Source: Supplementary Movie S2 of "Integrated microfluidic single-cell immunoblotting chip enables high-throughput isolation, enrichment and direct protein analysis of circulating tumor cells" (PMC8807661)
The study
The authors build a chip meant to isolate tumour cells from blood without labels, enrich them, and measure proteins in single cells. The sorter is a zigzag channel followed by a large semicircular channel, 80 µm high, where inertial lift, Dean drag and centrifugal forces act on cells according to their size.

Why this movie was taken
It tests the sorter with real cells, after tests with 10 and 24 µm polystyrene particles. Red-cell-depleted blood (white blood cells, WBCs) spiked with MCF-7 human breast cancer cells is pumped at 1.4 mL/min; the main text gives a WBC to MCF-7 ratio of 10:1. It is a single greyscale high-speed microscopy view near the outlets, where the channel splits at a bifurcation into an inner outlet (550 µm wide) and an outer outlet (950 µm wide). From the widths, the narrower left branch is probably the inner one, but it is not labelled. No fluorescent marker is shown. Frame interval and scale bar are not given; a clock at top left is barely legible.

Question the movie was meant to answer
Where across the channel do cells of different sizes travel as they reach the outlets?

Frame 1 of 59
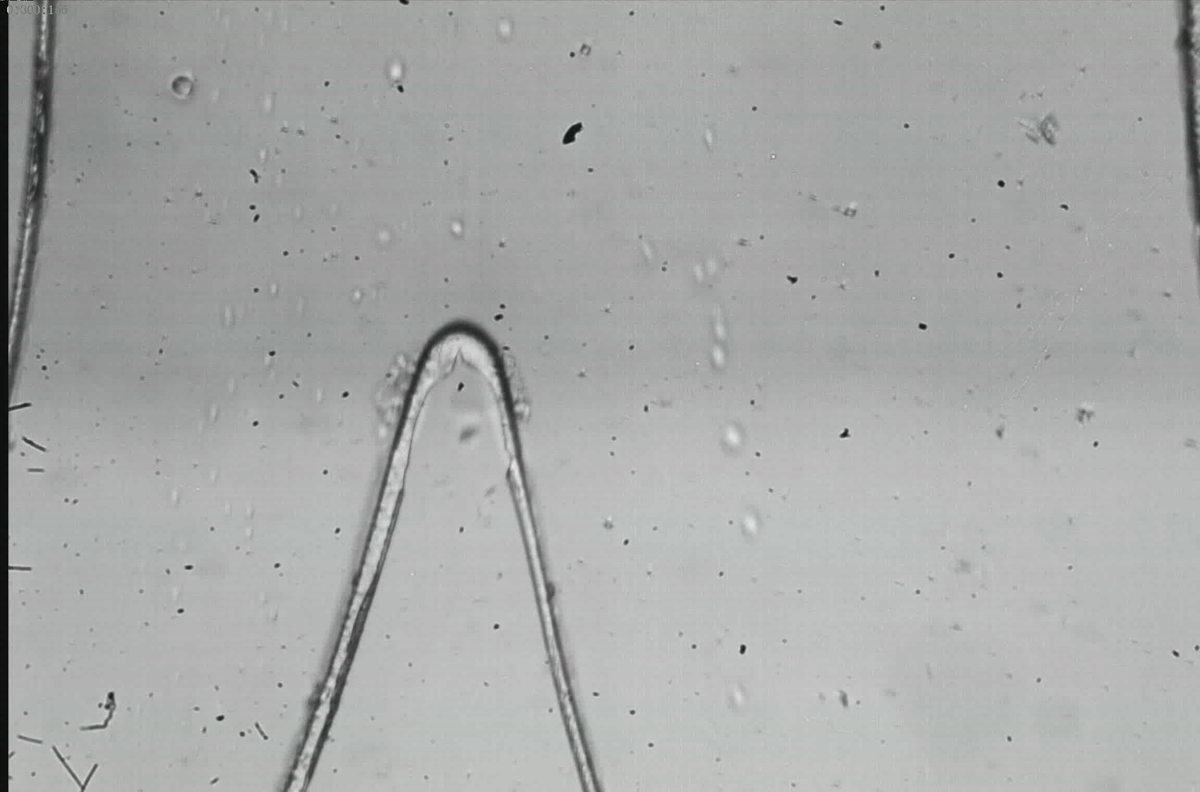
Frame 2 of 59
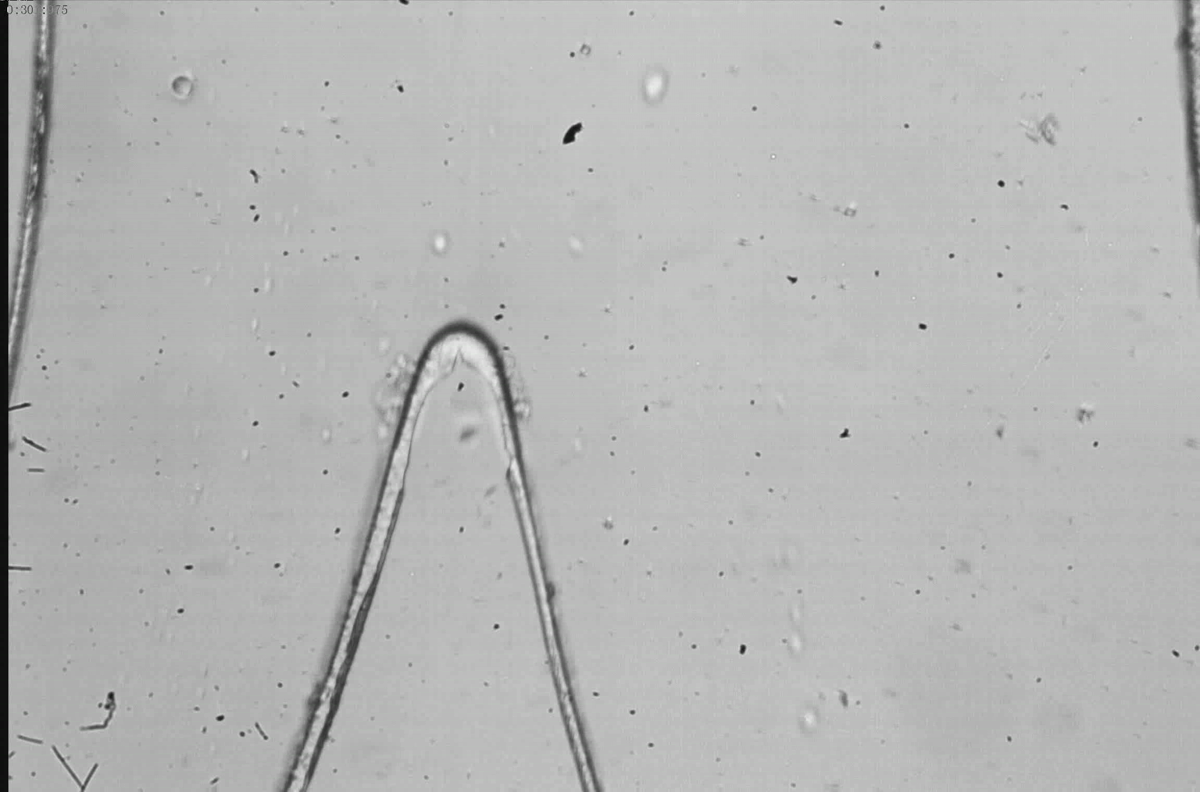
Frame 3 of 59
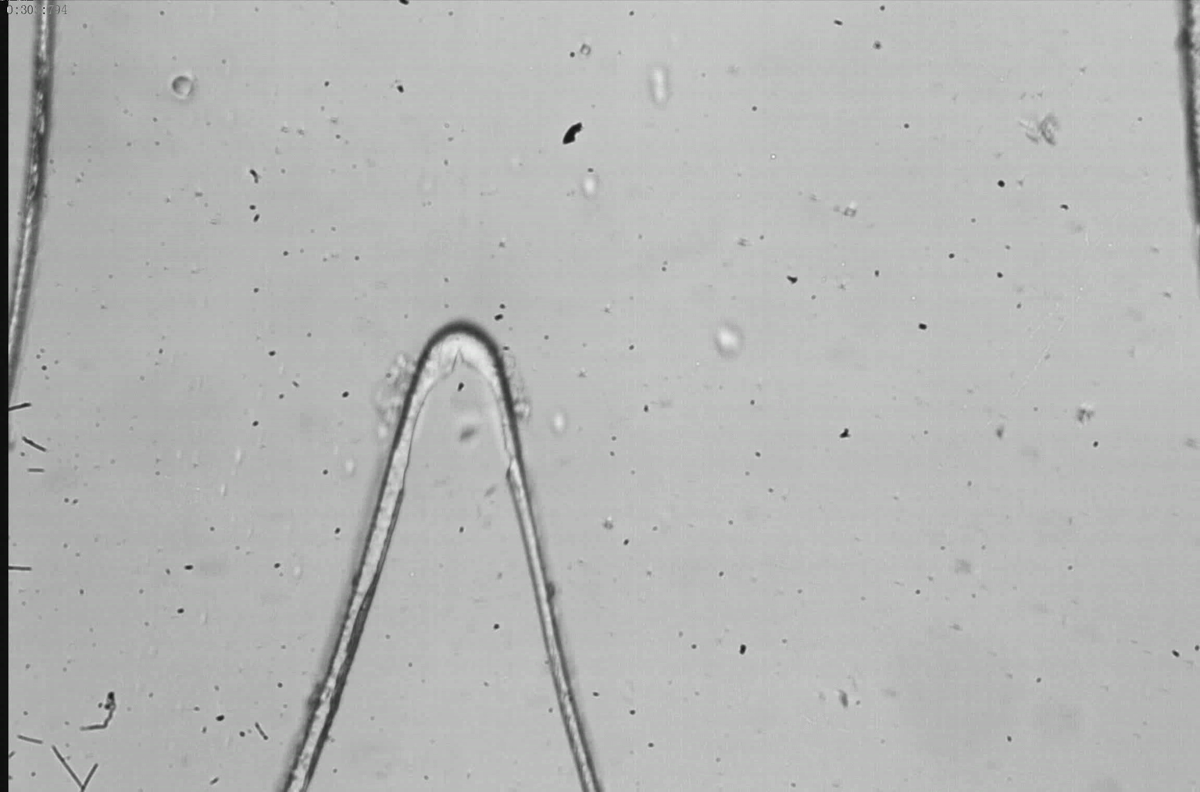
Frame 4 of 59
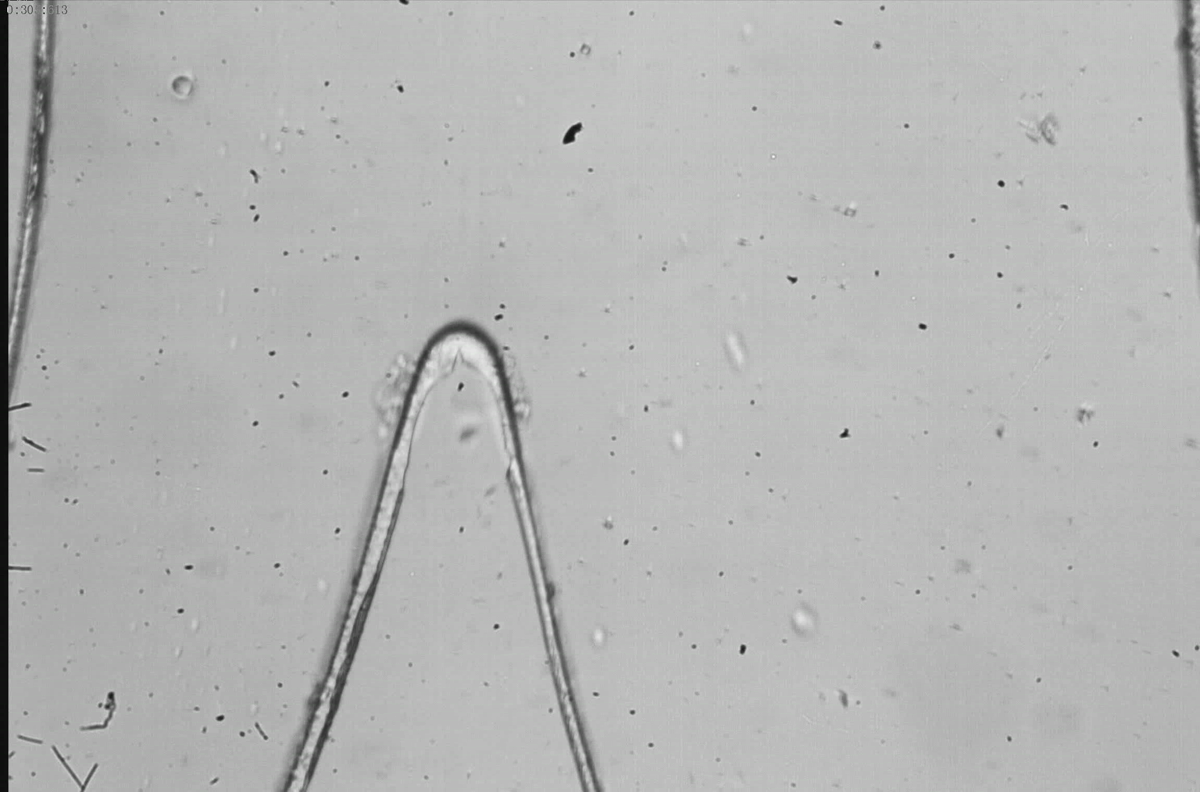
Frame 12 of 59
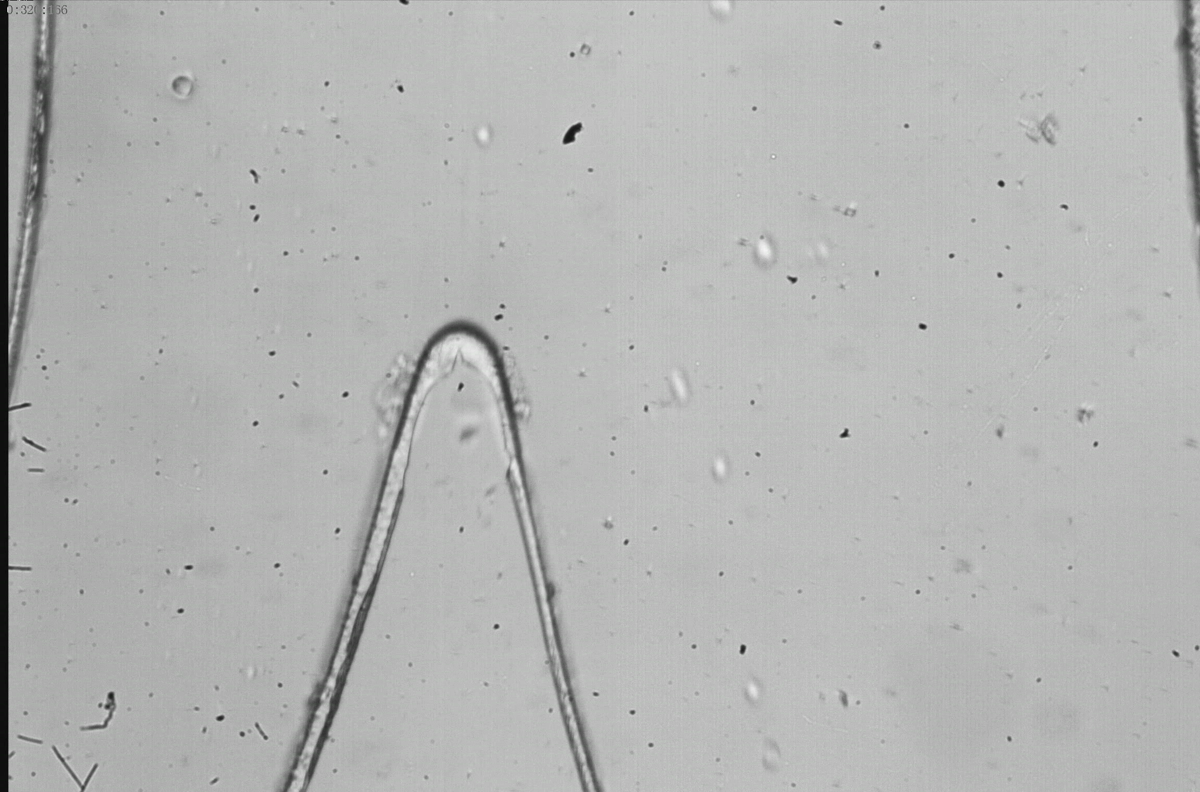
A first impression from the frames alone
The bright-to-faint cell balance may not fit a 10:1 white-cell to MCF-7 mixture. Seen: about 150 bright cells were followed past the tip in 59 frames, or 2-3 per frame. Faint cells never look ten times as common; one contrast-evened count gave about thirteen detectable cells upstream of the tip. Inference: if the bright cells were all MCF-7, a 10:1 mix would deliver about 25 white cells per frame, and each should stay in view for several frames. Either most white cells are invisible here, or many bright cells are white cells or aggregates, or this run did not have that ratio. Each option changes how pure the wider outlet would be. With the clock read as milliseconds and flow at 1.4 mL/min, 150 bright cells correspond to roughly 60,000 per mL, which can be compared with the spiked dose.

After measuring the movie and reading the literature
White cells look too few in sorter movie
In one short movie of a chip sorting cancer cells from white blood cells, detectable faint cells outnumber bright ones by only about 2.5 to 4, not 10 to 1; whether the missing white cells were too faint to see or were not in the filmed sample cannot be decided from this unstained movie.

The chip should send small white cells down the narrow branch and large MCF-7 cells down the wide one. The first reader noticed too few faint cells for a 10:1 mixture.

The deciding tests, a white-cell-only film and stained counts of this run, are missing, so the cause stays open. The count itself holds. In 59 frames I find 153 bright tracks, roughly, since linking was incomplete, and 2.7-3.6 bright cells per frame by flux. Because faint cells move more slowly, I compared flows. Faint cells outnumber bright ones 2.5 to 1 (2.1-3.2), or 3.5 to 1 with all dim right-lane objects; the loosest threshold gives 5.3, never ten.

In the bead movie, where both sizes are easy to see, small outnumber large by about 87 to 1 against a stated 50 to 1, with only five large beads. This gives no sign that counting such clips loses small particles. Yet beads arrive at 14-25% of stated doses, so the reader's comparison of about 60,000 per mL with a dose is unsafe, and I found no cell dose.

The reader offered three causes. That bright cells are largely white cells seemed attractive, because the paper measures 42.4% white cells and 45.1% MCF-7 in the wide outlet. A direct test went against it: bright cells form one class in log area and contrast (218 objects), although their minor axis slightly favours two. Beside them runs a separate dim class, 141 dim against 194 bright objects, with a gap between. Of 150 dim objects, 81 have a successor one flow step later, against 19-27% by chance, so many are moving cells. Dim per bright, 0.8-1.2, is near the paper's 0.70-0.94. That suggests, but does not show, that the carried-over white cells are the dim class.

This makes the narrow-lane shortage larger: about 21 white cells per frame would have to be hidden. Many could be. Copies of a typical faint cell are found 87% of the time, but 29% at half contrast and 7% at one-third, and Fig 4c shows dozens of stained white cells where bright field shows about ten spots. Against this, residual signal supports only about 11 hidden cells per frame at one-fifth contrast, and that estimate is weak. A filmed input richer in large cells remains a serious rival.

The practical consequence, a wide outlet far from pure, is already in Fig 3g/h and Fig 4, and the authors add a filter for it. What is left is a caution: this movie does not give the mixture ratio, and the rings in Fig 3f simplify it.

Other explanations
(a) The filmed run did not have 10:1 at this moment, about 30% as main cause. For: the hidden-cell requirement above is large; S1 delivers 14-25% of stated bead doses. Against: Fig 3g initial sample is 11:1, though not shown to be this run; syringe settling removes larger cells first (PMC12000163), the wrong direction unless settled cells arrive late.
(b) The bright stream is largely WBCs, about 10%. For: the paper's wide outlet is 42.4% WBC and 45.1% MCF-7; if bright cells were that mixture, the expected narrow-outlet WBC flow falls to 12-17 per frame. Against: the bright class is single-peaked and a separate dim class can hold the carry-over. One of three measures, minor axis, slightly prefers two components (BIC 1352.6 against 1364.4), so a minority cannot be excluded.
(c) Aggregates, about 5%. For: 71 of 151 merged 10 um bead objects in S1 lie at x>320; 30% of bright objects have area >600. Against: only 4.6% have major/minor >2, and area grows with brightness.
(d) Counting artefact: not the sole cause, since every threshold stays below 10. (e) Clock or flow misreading changes per-mL values, not the ratio.

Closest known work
Nearest: PMC8807661 (source, opened): flow cytometry shows WBC carry-over; no count of the movie. PMC12000163 (opened, passages): syringe settling gives wrong concentrations and relative proportions; same kind of bias, not shown to act here. PMC10145537 (opened, passages): high-speed tracking of A549 single cells and clusters; no white-cell mixture audit in the passages read. PMC13118628 (opened, passages): WBC carry-over and depletion in spiral sorters; different chip, outlet assays. PMC12391159 and PMC7281724: search hits, not opened. Left as new: only the count audit of this movie and the two contrast classes in its wide lane.

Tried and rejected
My first reading, that the bright stream is a near-equal WBC/MCF-7 mixture, was dropped: log area and log contrast are single-peaked and a separate dim class exists. Simple peak detection split cells into core and rings; ring energy was merged instead. Tracking missed 130 of 375 links, so flux was used as well. S1 objects of area about 240 were first taken as 24 um beads; their 14 x 22 px shape, twice the single-bead area, fits 10 um pairs, while 23-px round objects match the position labelled 24 um in Fig 3b. Pixel scale is unresolved (about 1 to 1.3 um/px), so no cell sizes are claimed. Residual energy and left-lane successor tests do not settle hidden cells.

